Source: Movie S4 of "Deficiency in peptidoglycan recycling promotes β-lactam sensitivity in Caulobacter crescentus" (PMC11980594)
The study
The authors delete or overexpress genes for cell wall (peptidoglycan) turnover and recycling in this curved gram-negative bacterium, and test growth, shape and response to antibiotics. One of the genes, sdpA, encodes a soluble periplasmic lytic transglycosylase, an enzyme that cuts peptidoglycan.

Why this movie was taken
It is one of six time-lapse movies comparing wild type (CB15N) and the sdpA deletion mutant (RP47) under ampicillin, cephalexin or mecillinam. This one is the mutant with cephalexin (5 µg/ml), a β-lactam that inhibits PBP3. Diluted overnight cultures grew for 2 h at 30°C, then were placed on a PYE agarose pad containing the drug and imaged for up to 12 h at 30°C. Single panel, transmitted light (apparently DIC, judging by the methods and the shaded look of the cells), with no fluorescent marker. No clock or scale bar is visible in the first and last frames; the frame interval and exact length of this movie are not stated.

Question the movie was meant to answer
How do cells lacking sdpA behave over time, in growth, division and shape, when exposed to cephalexin?

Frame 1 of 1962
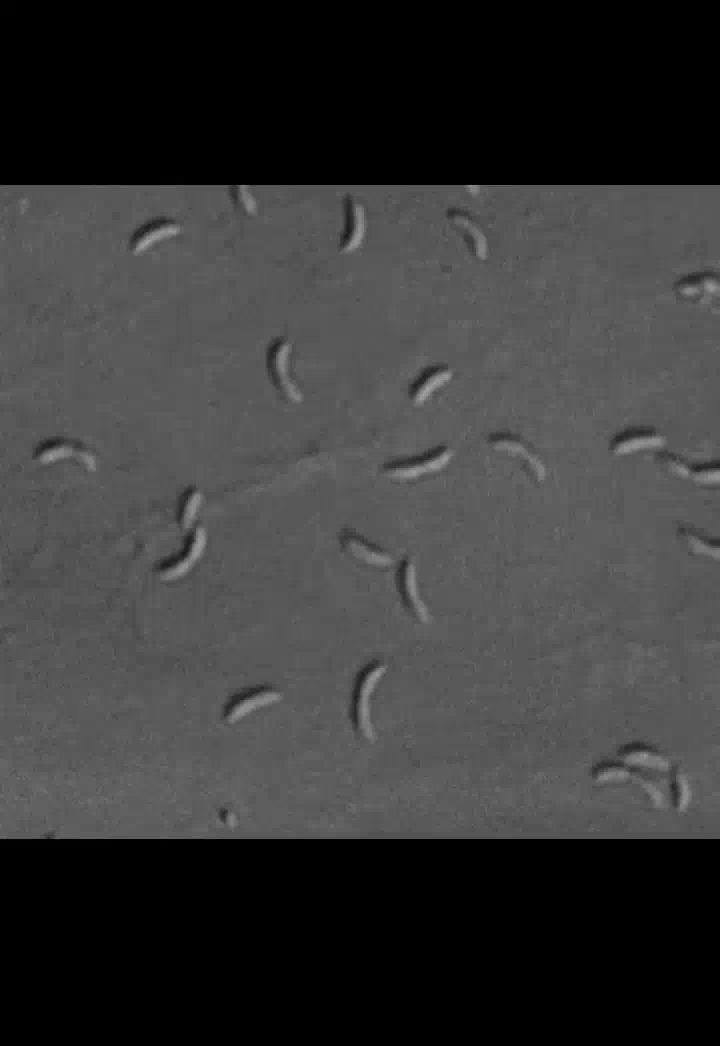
These are *Caulobacter crescentus* cells lacking SdpA, a periplasmic lytic transglycosylase. A thin peptidoglycan mesh between the two membranes holds each cell's shape, and the crescentin filament along the inner curve biases wall growth to give the crescent. Normally a motile swarmer becomes a stalked cell, elongates, constricts near the middle and divides into unequal daughters. Division needs PBP3 (FtsI), which crosslinks new septal peptidoglycan, and enzymes that cut old strands, freeing fragments for recycling. In wild-type *Caulobacter*, SdpA and the regulator DipM help recruit each other to midcell as constriction proceeds (PMC10336132).

Cephalexin blocks PBP3 while leaving much of the elongation machinery active, so cells would be expected to lengthen without dividing. The experiment asks whether losing one cutting enzyme changes how long they keep growing, how they deform and whether they lyse.

At the start nearly all cells look healthy: they are smooth, short crescents, mostly single, without filaments or bulges. One lumpy, irregular body at the field's edge is the exception, possibly an already damaged cell or a small clump. The mutation alone therefore leaves curvature and division broadly intact. The range of lengths fits an unsynchronised culture, and the longer, narrow-waisted cells and end-to-end pairs are probably in late division or recently separated, although chance contact could also explain the pairs. Stalks cannot be resolved, and no drug effect is visible yet.

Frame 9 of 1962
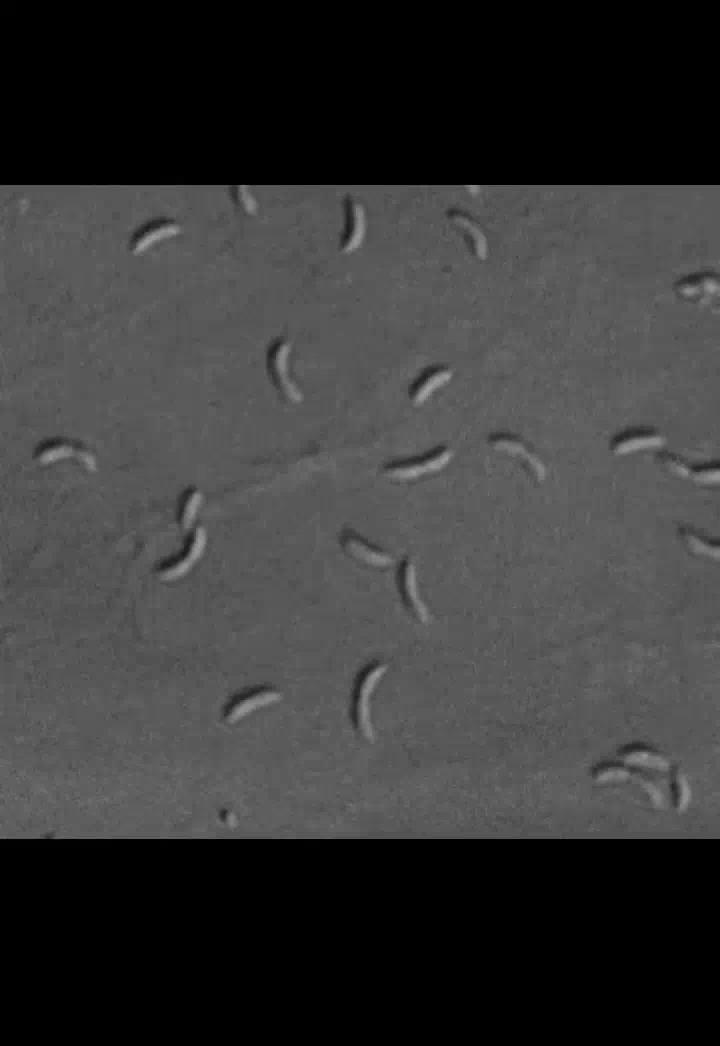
The mutant cells have had no time to respond: this view repeats the same camera exposure as the opening one, because each recorded image is held for eight or nine movie frames. The identical lengths, curvature and end-to-end contacts therefore say nothing about growth, division or envelope stability under cephalexin. If the movie spans 12 h, successive real exposures are about three minutes apart. In rich medium at 30°C *Caulobacter* typically doubles in roughly an hour and a half, so even normal growth would lengthen a cell by only a few percent from one exposure to the next.

An immediate collapse of the envelope is not expected anyway. A β-lactam can inactivate PBP3 quickly, but the existing wall still carries the turgor load, and a division failure shows only once cells outgrow the length at which they would have split. Whether constriction is blocked in the pairs has to be read from later exposures.

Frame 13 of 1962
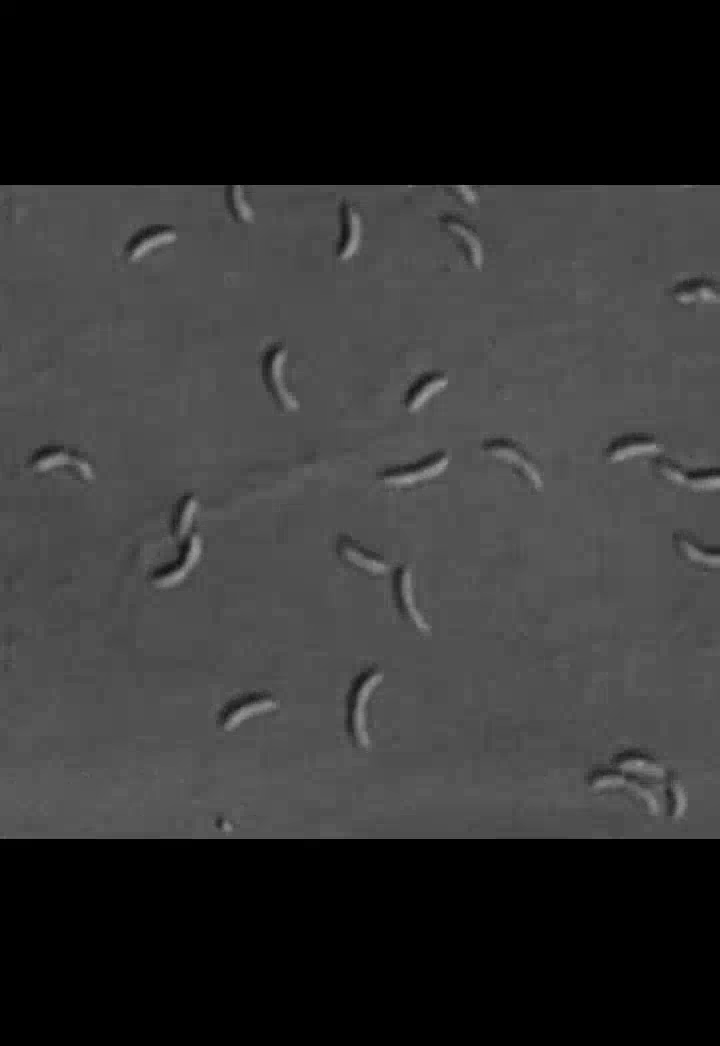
The mutant cells still show no measurable response to cephalexin: none has lengthened, split, bulged or lysed, and the end-to-end pairs remain in contact. All the cells shift together by the same small amount, so this is drift of the pad or stage, not swimming or growth pushing neighbours apart. This is the first new camera exposure, only about three minutes after the start if the movie spans 12 h, too short for new wall synthesis to show.

One cell near the centre that seemed pinched past its middle now has a smoother outline. A division furrow is not expected to relax this quickly, because it is built into the peptidoglycan, so a slight change in focus or image compression is the likelier cause. That weakens my earlier use of narrow waists to pick out late-dividing cells; firmer evidence would be a waist that persists and deepens, or stalls while the cell keeps elongating.

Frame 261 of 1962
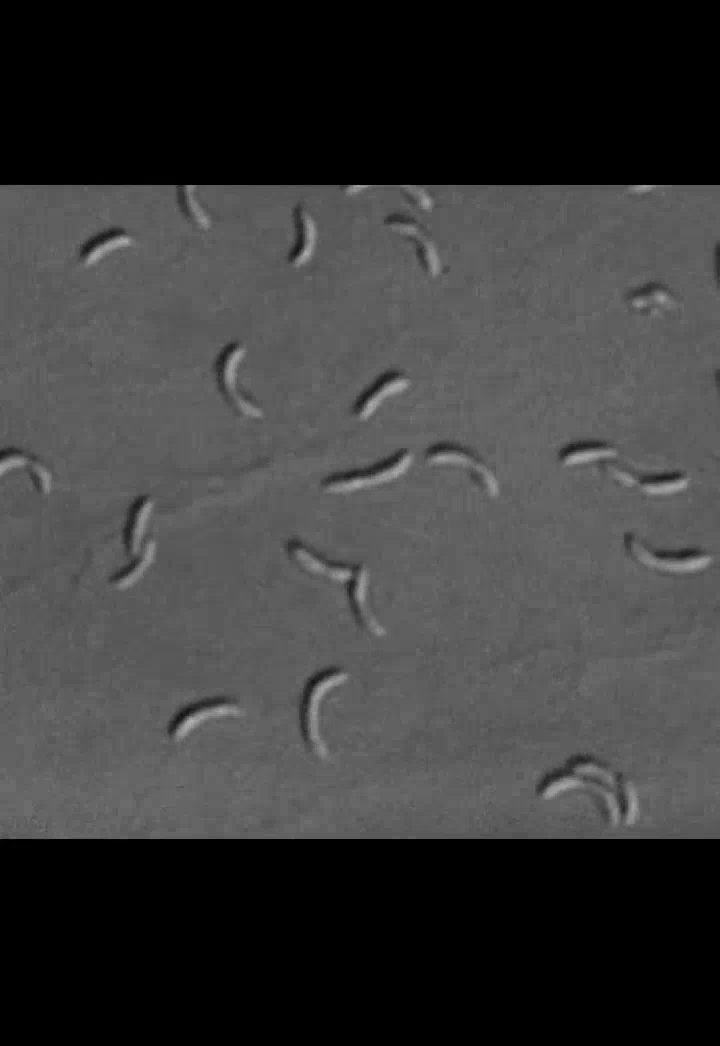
The mutant cells grow modestly and unequally and do not visibly divide. Most measured cells have lengthened by about 12 to 25% with little widening, nearly all of it in the first three quarters of the interval, so elongation is already slowing. At least three others, two short crescents near the upper edge and one arm of the V-shaped pair, gain less than a tenth. No cell is seen to separate into daughters, and extra cells at the edge arrive by drift. Elongation synthesis therefore continues for a time without SdpA under cephalexin, as expected if PBP3 is the main enzyme blocked. The crescents keep their curvature as they lengthen, so wall growth probably remains biased by crescentin. No cell bulges or becomes a ghost.

If the movie spans 12 h, about 90 minutes have passed, and this growth falls short of the doubling expected in rich medium.

In two end-to-end pairs, the tips now overlap or press against each other, which favours separate cells growing into contact over unfinished divisions. In one pair the lower cell grows thinner and paler as the upper one extends along it; it may be tilted aside, though early loss of turgor could look similar. One cell near the top has developed a kink, possibly a stalled constriction.

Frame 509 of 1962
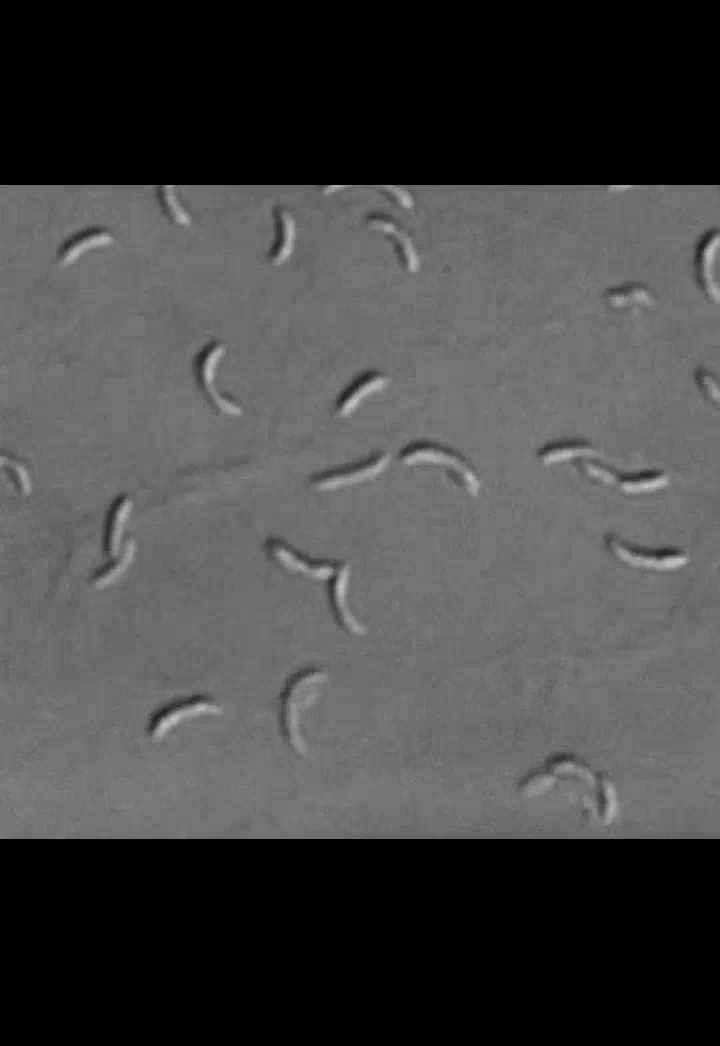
Growth stops and the first mutant cells lose envelope integrity, before any has become a long filament. The damage begins as a recoil. Late in the interval the short crescent above the long central cell, the sharp crescent near the far edge, the large lower crescent and the central cell each shorten by roughly 7 to 10%, most within a few exposures, while still sharp; other cells keep their length. A stretched wall probably retracts as turgor falls through a leaking membrane.

Some of them then fail. The large crescent first gains a pale swelling on its inner side, and only afterwards fades to a curved ghost, so a membrane bulge through weakened wall probably precedes the loss of contents. In *E. coli* under cephalexin, bulging likewise precedes lysis (PMC8372035). The central cell pales abruptly but keeps its outline. In the lower cluster the inner cell disappears and the outer one fades within the same short period.

The short and far-edge crescents stay sharp after their recoil, so shortening does not commit a cell to prompt lysis. None visibly divides. Lysis therefore does not require SdpA. Probably other wall-cutting enzymes keep opening a mesh that drug-impaired synthesis cannot repair. No deepening waist was seen before the bulge.

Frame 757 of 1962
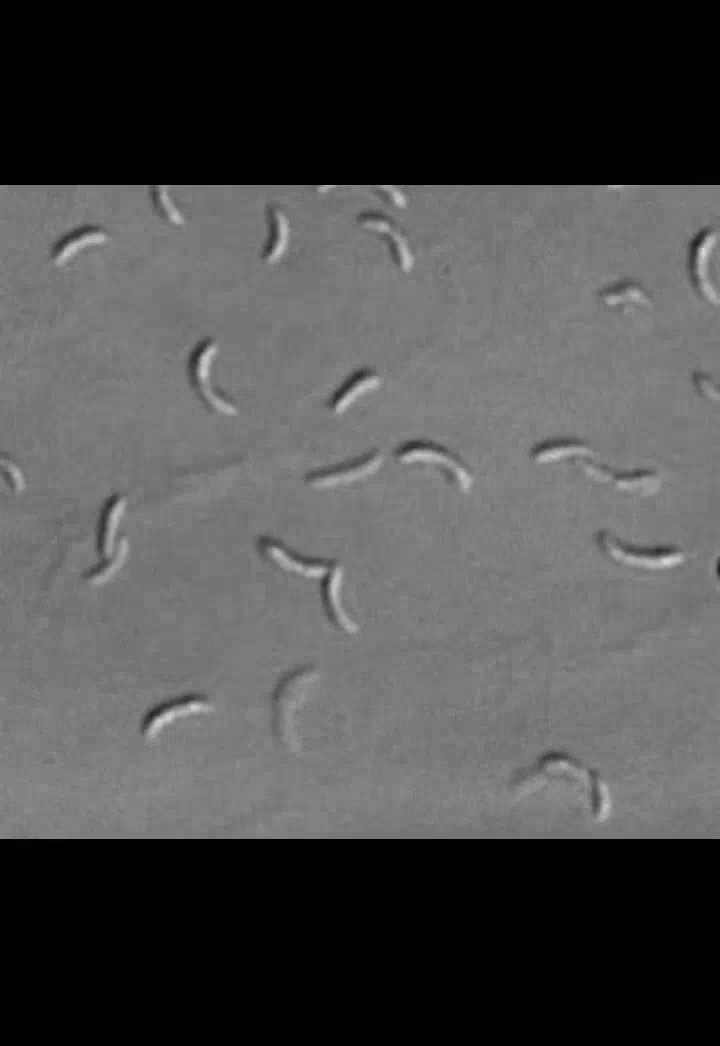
The mutant cells are now arrested, and envelope failure continues in individual cells. The intact crescents keep essentially the same length and curvature, and none constricts or separates. If the movie spans 12 h, that is about 90 minutes without measurable growth. Blocking PBP3 alone would be expected to let elongation continue, as it does for wild-type cells in the matching cephalexin movie, so the stall suggests wider damage or stress, although conditions on the pad could contribute.

The large lower ghost quickly loses most of its remaining contrast, but its swollen inner side persists as a faint, broad outline: the contents have probably drained, leaving a husk of wall and bulged membrane. In the lower cluster the outer cell completes its fading to an outline.

Late in the interval the end cell of the three-cell chain pales with a blurred, swollen side, and the middle cell beside it pales at the same time, while the far cell stays sharp. Such joint failure fits two compartments that still share cytoplasm, or one bent cell, more than independent lysis of neighbours, although damage passing between touching cells is not excluded.

The pale central cell fades only slightly further and does not recover, so whether it lysed remains uncertain.

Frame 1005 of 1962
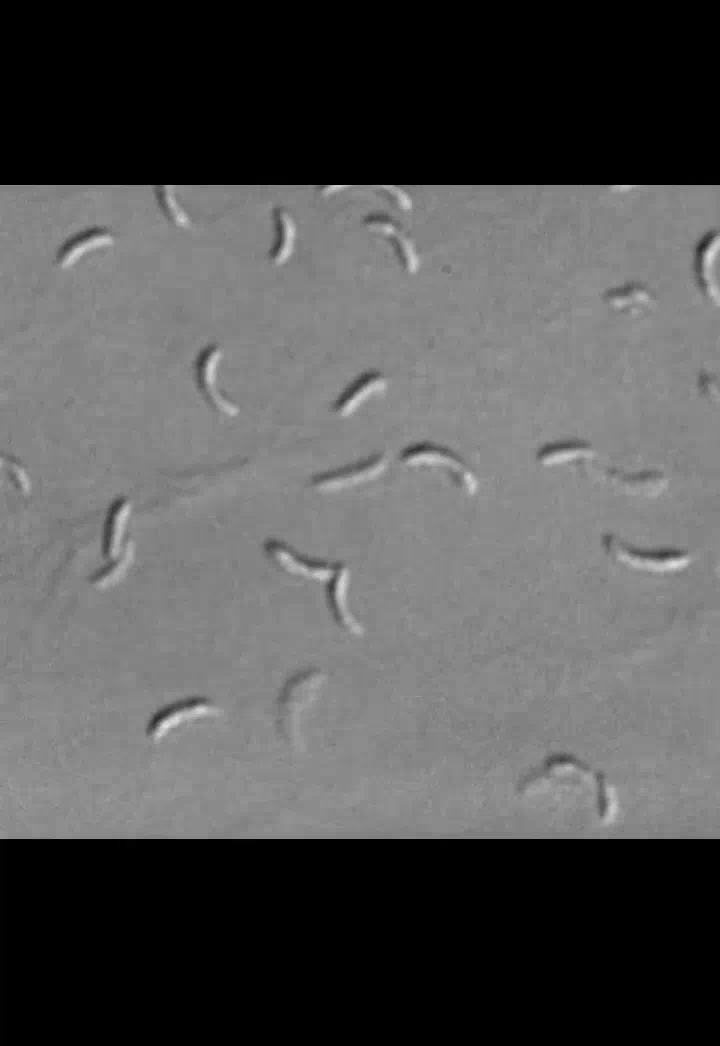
The arrested mutant cells show one new recoil and one finished lysis. Early in the interval, the isolated, strongly curved cell in the upper part of the field shortens by about 7% within a few exposures, then stays that size while losing some contrast. This small, lasting retraction probably reflects lost turgor: a stretched wall recoils when the membrane leaks, without bursting. It repeats what the short crescent and the central cell did earlier, which makes partial permeabilisation of those cells more likely, though not proven.

The middle cell of the three-cell chain finishes fading by about the middle of the interval, alongside the already pale end cell. The far cell of the chain remains sharp to the point of contact, so loss of contents does not spread through mere touching.

In the lower cluster the arched cell keeps its contrast. The faint, uneven area inside its curve is where the two lysed neighbours lay, so it is more likely their residual envelope than a bulge of the arched cell itself.

The remaining sharp crescents neither lengthen nor divide, so arrest continues without recovery. Their persistence suggests that failure depends on each cell's local wall damage, but DIC cannot show whether they are alive.

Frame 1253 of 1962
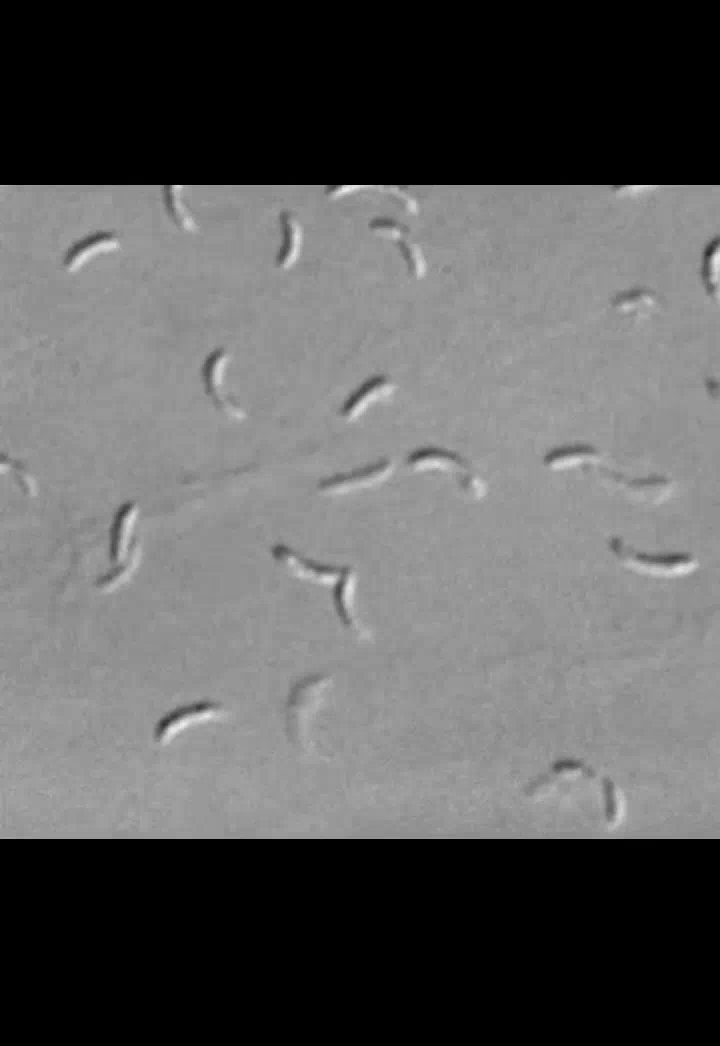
The arrested mutant cells undergo no new lysis in this interval. If the movie spans 12 h, this is about an hour and a half of stability: the sharp crescents keep their length and neither divide nor lose their outline, and the ghosts and pale central cell stay as they were.

The one local change is on the short crescent above the pale central cell, which recoiled earlier. A small pale projection gradually appears on its inner side near one pole while the rest of the cell stays dense. It is probably membrane bulging through weakened wall, and its slow growth suggests that turgor is already low, since a fully pressurised bulge would be expected to swell and burst.

The free end of the V-shaped pair's lower cell, the lower arm of the strongly curved cell and the far tip of the central cell's neighbour all blur gradually and together. Because parts of unrelated cells soften at once, a slow focus shift acting on tilted ends explains this better than simultaneous failure of several poles.

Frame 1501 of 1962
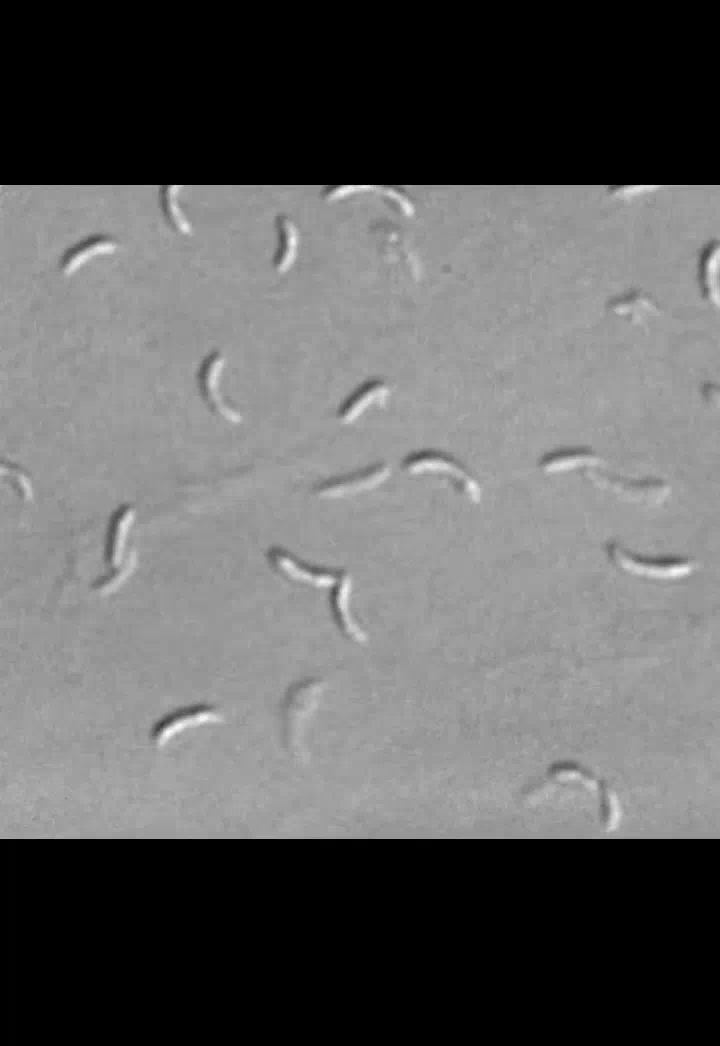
Another arrested mutant cell lyses, and its kinked shape suggests where walls fail. The bent cell near the top stays sharp for the first half of the interval, then loses contrast over a few exposures. Both arms start to fade together, while a pale patch forms on the inner side of the bend and a compact remnant stays at the bend itself, leaving a faint ghost. Simultaneous fading fits one cell with continuous cytoplasm, perhaps ruptured at a stalled constriction, although two linked cells failing together remain possible.

The pale projection on the inner side of the short crescent becomes a more distinct hook near one pole, probably a membrane bulge through weakened wall. The central cell itself fades very slightly further, consistent with slow leakage.

The blurred ends of the V-shaped pair's lower cell, the strongly curved cell and the central cell's neighbour all sharpen again, as expected when focus returns. Other intact crescents still neither lengthen nor divide.

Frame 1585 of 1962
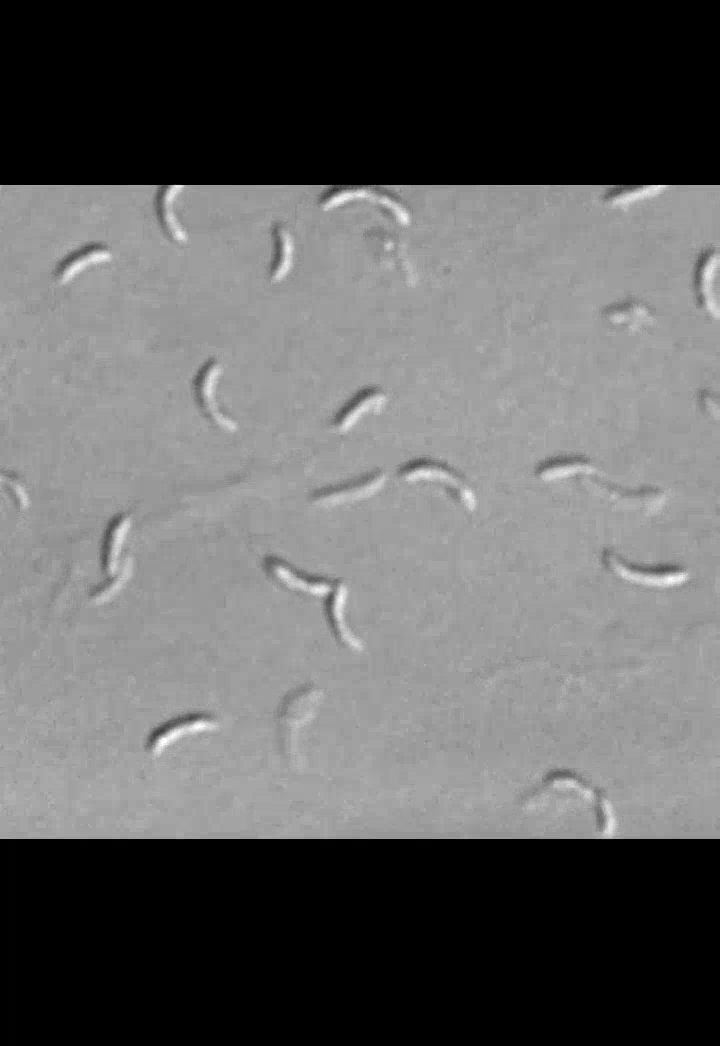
The surviving mutant cells stay arrested, and no new envelope failure is visible. The intact crescents keep their length, curvature and contrast, none constricts or separates, and the V-shaped pair remains joined at its tips. All the cells shift together, which is drift. If the movie spans 12 h, this pause lasts about 30 minutes, so the latest lysis is not followed at once by others.

The damaged cells are also stable. The small hook on the short crescent neither swells nor bursts. If it is a membrane bulge, turgor has probably fallen or some wall still supports it. The pale central cell does not fade further, so any leakage has slowed below what can be seen.

The oldest ghost still keeps a widened, faint outline on its inner side: some bulged envelope there has outlasted the drained contents.

